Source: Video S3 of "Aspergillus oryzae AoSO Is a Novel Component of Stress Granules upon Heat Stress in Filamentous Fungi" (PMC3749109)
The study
The authors expose living A. oryzae hyphae to various stresses, use fluorescent fusion proteins to look for stress granules (cytoplasmic mRNA-protein assemblies), and test whether the protein AoSO has any connection with them.

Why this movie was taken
It is live imaging of the wild-type strain under heat stress, for comparison with other stresses and with a strain lacking the Aoso gene. The cells express AoPab1-EGFP, a fusion of the homolog of yeast poly(A)-binding protein Pab1p; compact bright foci of it are read as stress granules. Cells were grown at 30°C for 18 h and then heat-stressed (45°C for 10 min in the general methods; the exact delay before filming is not given). There is one greyscale panel: EGFP fluorescence by spinning-disk confocal, single focal plane, showing a hypha with its tip in view. 100 frames, 550 ms apart, about 54 s in all. No clock or scale bar is shown.

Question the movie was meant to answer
How does AoPab1-EGFP signal behave over time in a heat-stressed wild-type hypha, and do any foci move?

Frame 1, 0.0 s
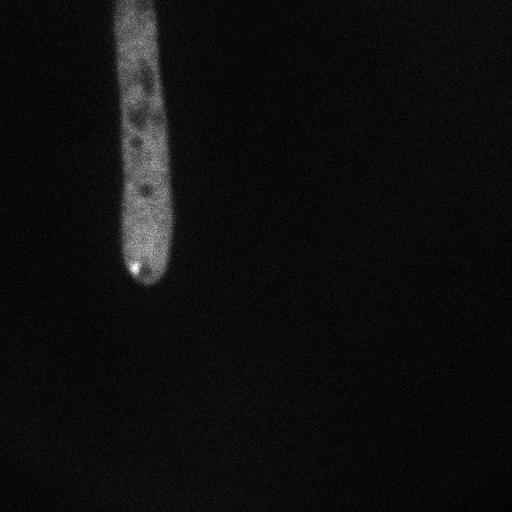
This is the tip compartment of an *Aspergillus oryzae* hypha, a multinucleate tube that grows only at its apex. Motors running on microtubules and actin normally carry secretory vesicles there to supply new membrane and wall. AoPab1 binds the poly(A) tails of mRNAs and, by analogy with yeast Pab1p, helps stabilise and translate them, so in an unstressed cell it should be spread through the cytoplasm. Stress that blocks translation initiation releases mRNAs from ribosomes, and these can condense with Pab1 and other proteins into stress granules. The movie asks how this pool behaves after heat stress, and whether granules stay put or travel.

The hypha has already responded when filming begins: AoPab1-EGFP forms one compact, bright focus at the extreme apex, off-centre near the cell edge, so its assembly was not recorded. Most AoPab1 nevertheless remains diffuse, filling the cytoplasm back from the tip. Rounded compartments further back exclude it and are probably vacuoles or nuclei, which this single label cannot distinguish. A smaller excluded zone lies right beside the focus, perhaps an organelle or the vesicle cluster of the growth apparatus. One frame cannot show whether the focus is anchored or whether the tip is still growing.

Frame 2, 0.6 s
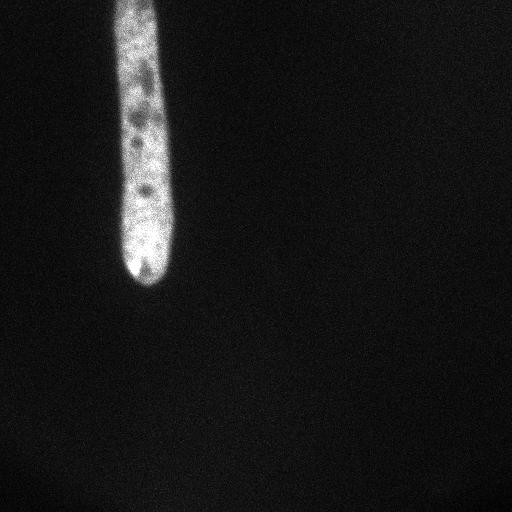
AoPab1 has probably not been redistributed in this half second. The whole hypha brightens at once, by about 1.8- to 1.9-fold both near the apex and far behind it, and even the empty medium brightens. That is far faster than the cell could make and mature new EGFP fusion protein, and a rush of protein into the compartment would not lift every region together. A change in excitation or exposure is the likely cause, so the brightness says nothing about granule growth.

The brighter signal does show that the diffuse AoPab1 pool is uneven, richest in the cytoplasm just behind the apex and weaker further back. Cytoplasm between the rear organelles is also weaker, so crowding by organelles is not the whole reason. A ribosome- and mRNA-rich apex could explain it, but so could the hypha narrowing or tilting out of the focal plane.

The focus stays in the same corner of the apex, but its edge now merges with near-saturated cytoplasm, so its apparent enlargement is not reliable. The excluded zone beside it shows as a wedge pointing backward. Its extent is the same as in the dimmer first frame, so better contrast explains the change. The tip outline and the larger excluded compartments hold their positions, as expected over so short a time even if the hypha is growing.

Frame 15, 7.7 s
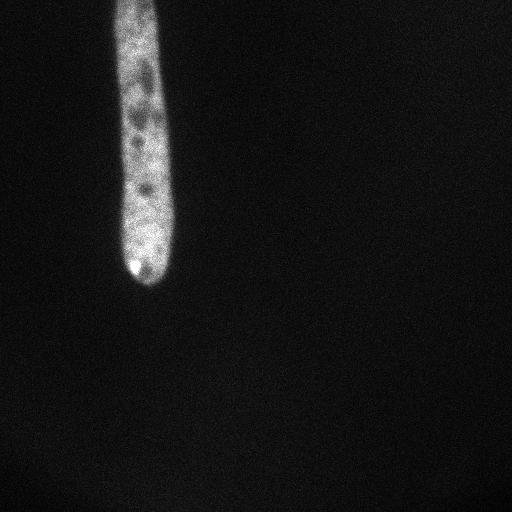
The hypha keeps its AoPab1 assembly parked at the apex: over seven seconds the focus stays against the same flank of the tip, with no directed run and no sign of splitting or fusing. Motor cargo in hyphae commonly covers micrometres in this time, so the granule is not being hauled along a track now. It may be tethered near the cortex, or simply be too large to diffuse far through crowded cytoplasm.

Diffuse AoPab1 dims gradually along the whole compartment, while the focus stands out more sharply. Photobleaching is the simplest explanation. Recruitment into the focus should enlarge it, and no clear growth is visible, although its near-saturated signal could hide modest gain or loss. No new foci appear.

The cytoplasm around the granule is not frozen. From about 4 s a small round body that excludes AoPab1 becomes distinct just behind the apex, near the flank opposite the focus. It is probably a small organelle moving within or into the focal plane. The excluded zone beside the focus keeps its extent and backward-pointing tail, and the larger compartments behind stay in place. The tip shows no measurable advance, but this interval is too short to say growth has stopped.

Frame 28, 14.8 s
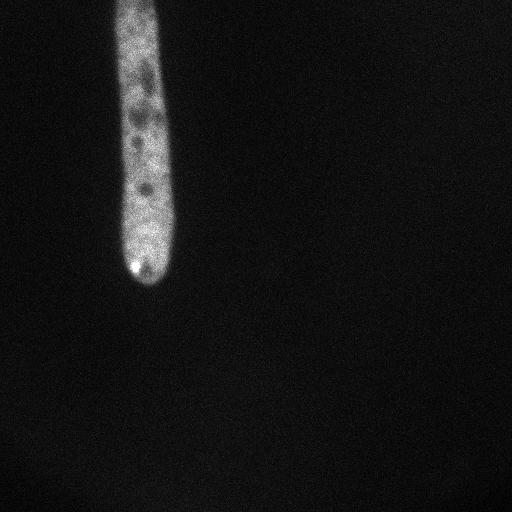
The AoPab1 assembly remains parked: for another seven seconds the focus keeps to the same apical flank, without splitting, fusing or running back along the hypha, and no second focus forms. Persistence over nearly 15 s makes confinement, by a tether or by dense surrounding cytoplasm, more likely than a brief pause between transport runs, though a longer pause is still possible.

Diffuse AoPab1 continues to fade along the whole compartment, and the focus now looks slightly smaller. If the granule were drawing in the lost cytoplasmic protein, it should grow or brighten, so this supports bleaching over recruitment. The apparent shrinkage probably comes from bleaching too, as its dimmer rim drops out of saturation, although slight disassembly cannot be excluded.

The small excluded body behind the apex shifts slightly rearward from about 9 s and fades from view by about 13 s, probably leaving the focal plane. Small organelles can therefore still move in this heat-stressed tip while the granule stays put. The larger excluded compartments and the zone beside the focus largely hold their places, so no bulk cytoplasmic flow is evident. The tip has not measurably advanced.

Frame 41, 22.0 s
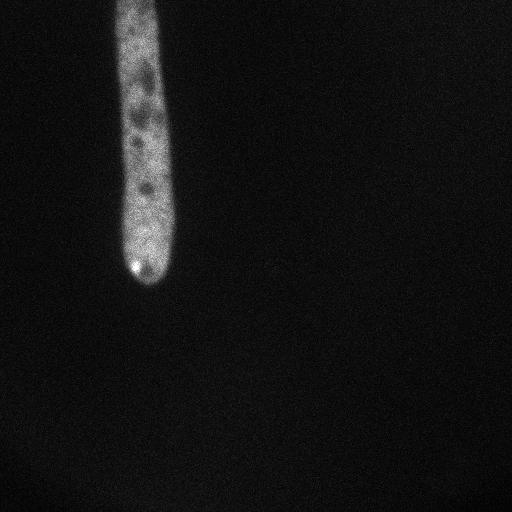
The AoPab1 assembly is still held at the same apical flank after 22 s, and nothing new happens: it does not travel, split or fuse, and no second focus appears. A granule diffusing freely should have wandered visibly by now, unless it is very large or the surrounding cytoplasm is very dense, so confinement gains support. The movie cannot say what holds it.

Diffuse AoPab1 fades a little further along the whole compartment, as expected from continued bleaching. The focus remains far brighter than its surroundings, so the granule shows no sign of dissolving on this timescale. Whether AoPab1 molecules exchange between granule and cytoplasm stays unknown, because near-saturation of the focus hides its own rate of fading.

The excluded compartments keep their order and spacing, and the tip has not visibly advanced. Heat may have slowed growth, but slow extension could still go undetected.

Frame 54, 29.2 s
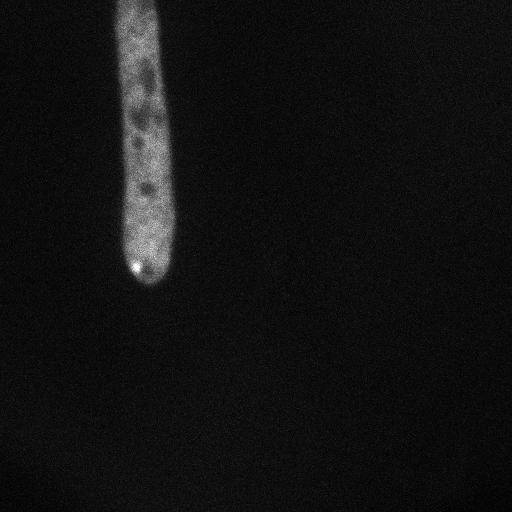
The AoPab1 assembly remains confined to the same apical flank through 29 s, with no transport run, split, fusion or new focus. Even a brief excursion and return would be hard to miss at this sampling, so the granule has probably stayed put throughout rather than cycling along a track.

Diffuse AoPab1 fades slightly again along the whole compartment, including far from the apex, while the focus does not grow. That still fits bleaching better than recruitment into the granule. The focus stays compact and bright, so the cell is not visibly dismantling it, though clipped brightness could hide a small loss.

The excluded compartments blur or sharpen a little at their edges but keep their places, as organelles jostling within the focal plane would. The tip again shows no measurable advance.

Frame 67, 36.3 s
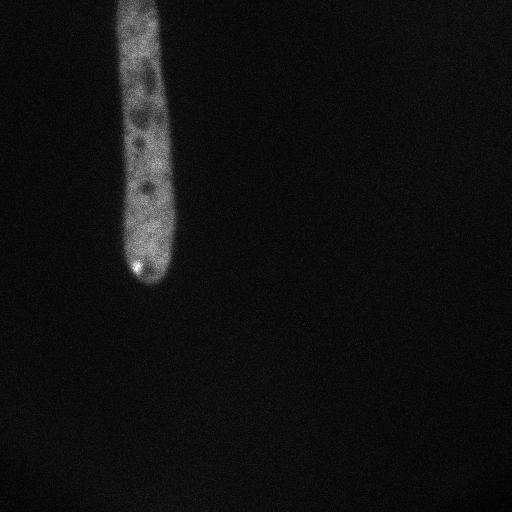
The AoPab1 assembly stays confined to the same apical flank through 36 s, again without a transport run, split, fusion or new focus, so the heat-stressed tip looks stable on this timescale.

The focus is now bleached almost out of saturation and looks slightly dimmer, its brightest part smaller, while diffuse AoPab1 keeps fading along the compartment. At 33-35 s the cytoplasm is as bright as it was in the dimmer first frame, and the focus is then also about as bright as it was there. The granule has therefore kept roughly its original share of AoPab1, give or take perhaps a fifth. That fits bleaching of both pools and argues against the granule growing at the cytoplasm's expense or dissolving strongly, although it cannot show whether molecules exchange between them.

The focus's interior looks less uniform in this frame. Several smaller assemblies packed together could look like this, but neighbouring frames together show a single peak, so noise or a slight focal shift is more likely. The excluded compartments and the zone beside the focus keep their places, and the tip still shows no measurable advance.

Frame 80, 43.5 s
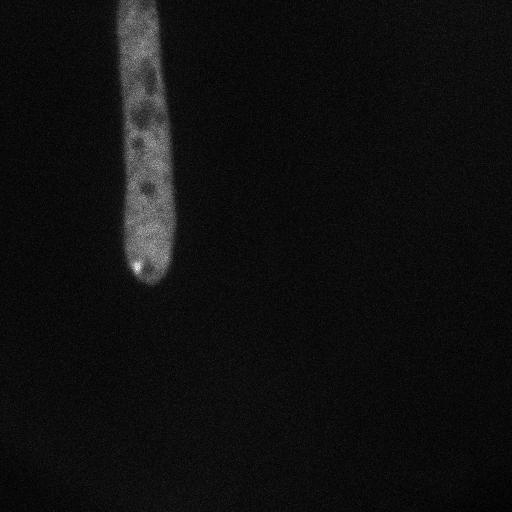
The hypha keeps its AoPab1 assembly confined to the same apical flank through 43.5 s, with no transport run, split, fusion or new focus. Heat-stressed cytoplasm at this tip is therefore neither moving the granule nor visibly building others on this timescale.

Diffuse AoPab1 fades a little more along the whole compartment, and the focus dims modestly while staying compact and well above its surroundings. This parallel loss again fits bleaching, with no sign of net recruitment or dissolution. The granule's uneven interior, noted at 36.3 s as possible packing of smaller assemblies, varies from moment to moment without resolving into stable separate parts, so noise or slight focal changes now seem the better explanation.

The excluded zone beside the granule persists, as do the larger compartments behind, with only slight changes at their edges. The tip has not measurably advanced, although slow growth would still escape notice.

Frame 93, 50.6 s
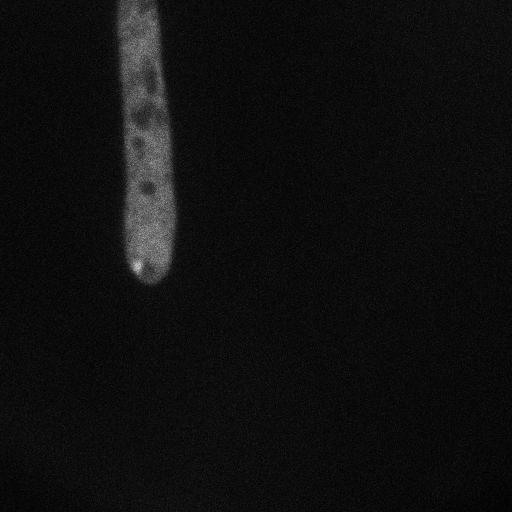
The AoPab1 assembly has stayed at the same apical flank through 50.6 s, with no directed run, split, fusion or new focus. Nearly the whole recording therefore shows one persistent, confined granule rather than moving ones. It reveals neither what confines the granule nor whether longer-range movement occurs over minutes.

The granule's peak is again a little dimmer, yet it stays compact and clearly above the slowly fading cytoplasm. Bleaching remains the simplest cause, though slight loss of AoPab1 from the granule cannot be separated from it. Persistence need not mean a static interior, since molecules could exchange without changing the granule's outline.

The excluded compartments and the zone beside the granule keep their places, so bulk flow is still not evident. The tip has not visibly advanced in about 50 s. Growth is probably slow or paused, perhaps because of the heat, but there is no unstressed hypha here for comparison.

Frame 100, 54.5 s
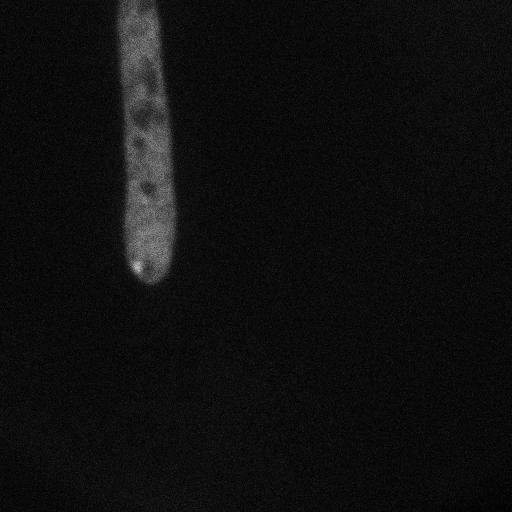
The AoPab1 assembly ends the recording where it began, against the same apical flank. No change over these last four seconds exceeds the flicker between neighbouring frames. The granule remains compact and brighter than the surrounding cytoplasm, the excluded compartments keep their places, and the tip has not measurably advanced.

For about 54 s, then, this heat-stressed hypha holds one persistent, confined focus while most AoPab1 stays diffuse. The cytoplasmic signal has roughly halved since 0.6 s all along the compartment, and since leaving saturation at about 36 s the focus has faded in step with it. If the focus is a stress granule, only part of the AoPab1 pool has condensed, and the cell neither enlarges nor dismantles it noticeably on this timescale. Its position beside the apex may reflect local mRNA or a cortical tether, but one marker cannot test either. The film covers one focal plane, so granules above or below it would be missed. Assembly and recovery probably occur outside this short window.

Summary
AoPab1 binds mRNA poly(A) tails and normally supports translation throughout the cytoplasm. When stress blocks translation initiation, released mRNAs can condense with it into stress granules. This hypha had already responded at 0.0 s, with one compact AoPab1 focus against one flank of the apex and most AoPab1 still diffuse around excluded organelles. The whole compartment brightened together by 0.6 s, too fast for new protein, so a change in excitation or exposure is likely. From 0.6 to 54.5 s the diffuse pool lost about half its signal everywhere without the focus growing, which fits photobleaching better than recruitment. Near-saturation hid the focus's early fading. When the cytoplasm had bleached back to its first-frame brightness, at 33-35 s, the focus also matched its first-frame brightness, and the two then faded in step to the end. The granule therefore kept a nearly constant share of AoPab1, although a change of up to about a fifth could be missed. It never travelled, split or fused, and no second focus appeared. A small sideways shift was shared with the whole hypha. A small AoPab1-excluding body came into view behind the apex at about 4 s and was gone by about 13 s, while the larger compartments stayed in order and the tip did not advance.

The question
In this heat-stressed hypha, AoPab1-EGFP persists as a single apical focus over a fading diffuse pool, and the focus does not move relative to the cell. The frames at 0.0, 7.7, 29.2, 43.5 and 54.5 s all show it on the same apical flank, beside the same excluded zone, and its distance from the hyphal midline varies by only about 1% of the hyphal width. The study's film of an oxidatively stressed wild-type hypha (Video S2), taken at the same frame rate, shows a focus leaving the tip and travelling far back within the same time, so such a run would have been seen here. The *Aoso* deletion hypha under heat (Video S4) also holds a focus that moves only locally, so confinement does not obviously need AoSO, though each film shows one hypha. The movement question is answered for this focus, in this focal plane and over 54 s. For signal over time, large net gain or loss is excluded, but modest change and molecular exchange are not. Assembly, recovery and behaviour in other hyphae were not recorded, and without a second marker the focus is only presumed to be a stress granule.

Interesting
1. The focus sits at the apex, although AoPab1 is available all along the compartment. Stress granules in *A. oryzae* are reported around the hyphal tip (PMC8303533), so this position is probably not chance. Local mRNA is one possible cause: unstressed *A. oryzae* concentrates actin mRNA at the tip but excludes α-amylase mRNA from it (PMC7536267). Apical signalling or a cortical tether are others. The position is certain in this cell, but its cause is a guess. Mapping foci in many hyphae, imaging poly(A) RNA and depolymerising actin or microtubules would test it.

2. A small zone excluding AoPab1 stays beside the focus throughout, on the axis of the hypha and about a quarter of a hyphal width behind the tip. That is where the Spitzenkörper, the vesicle cluster that feeds growth, would be expected, but a small vacuole is also possible. It could physically confine the granule. The pairing is clear, but contact is uncertain in a single plane. Z-stacks with FM4-64 and a vesicle marker would identify it.

3. The tip shows no forward advance in 54 s, to within about 2% of the hyphal width. Unstressed *A. nidulans* tips extend about 0.65 µm/min at a width of about 2.5 µm (PMC3281053), which would be roughly a quarter of a width in this time. Heat may have paused polar growth while translation is reduced. I am confident about the lack of advance, but not about heat as the cause, since growth may already have been slow or imaging may have stopped it. Filming the same tips before, during and after heat, with unheated controls, would separate these.

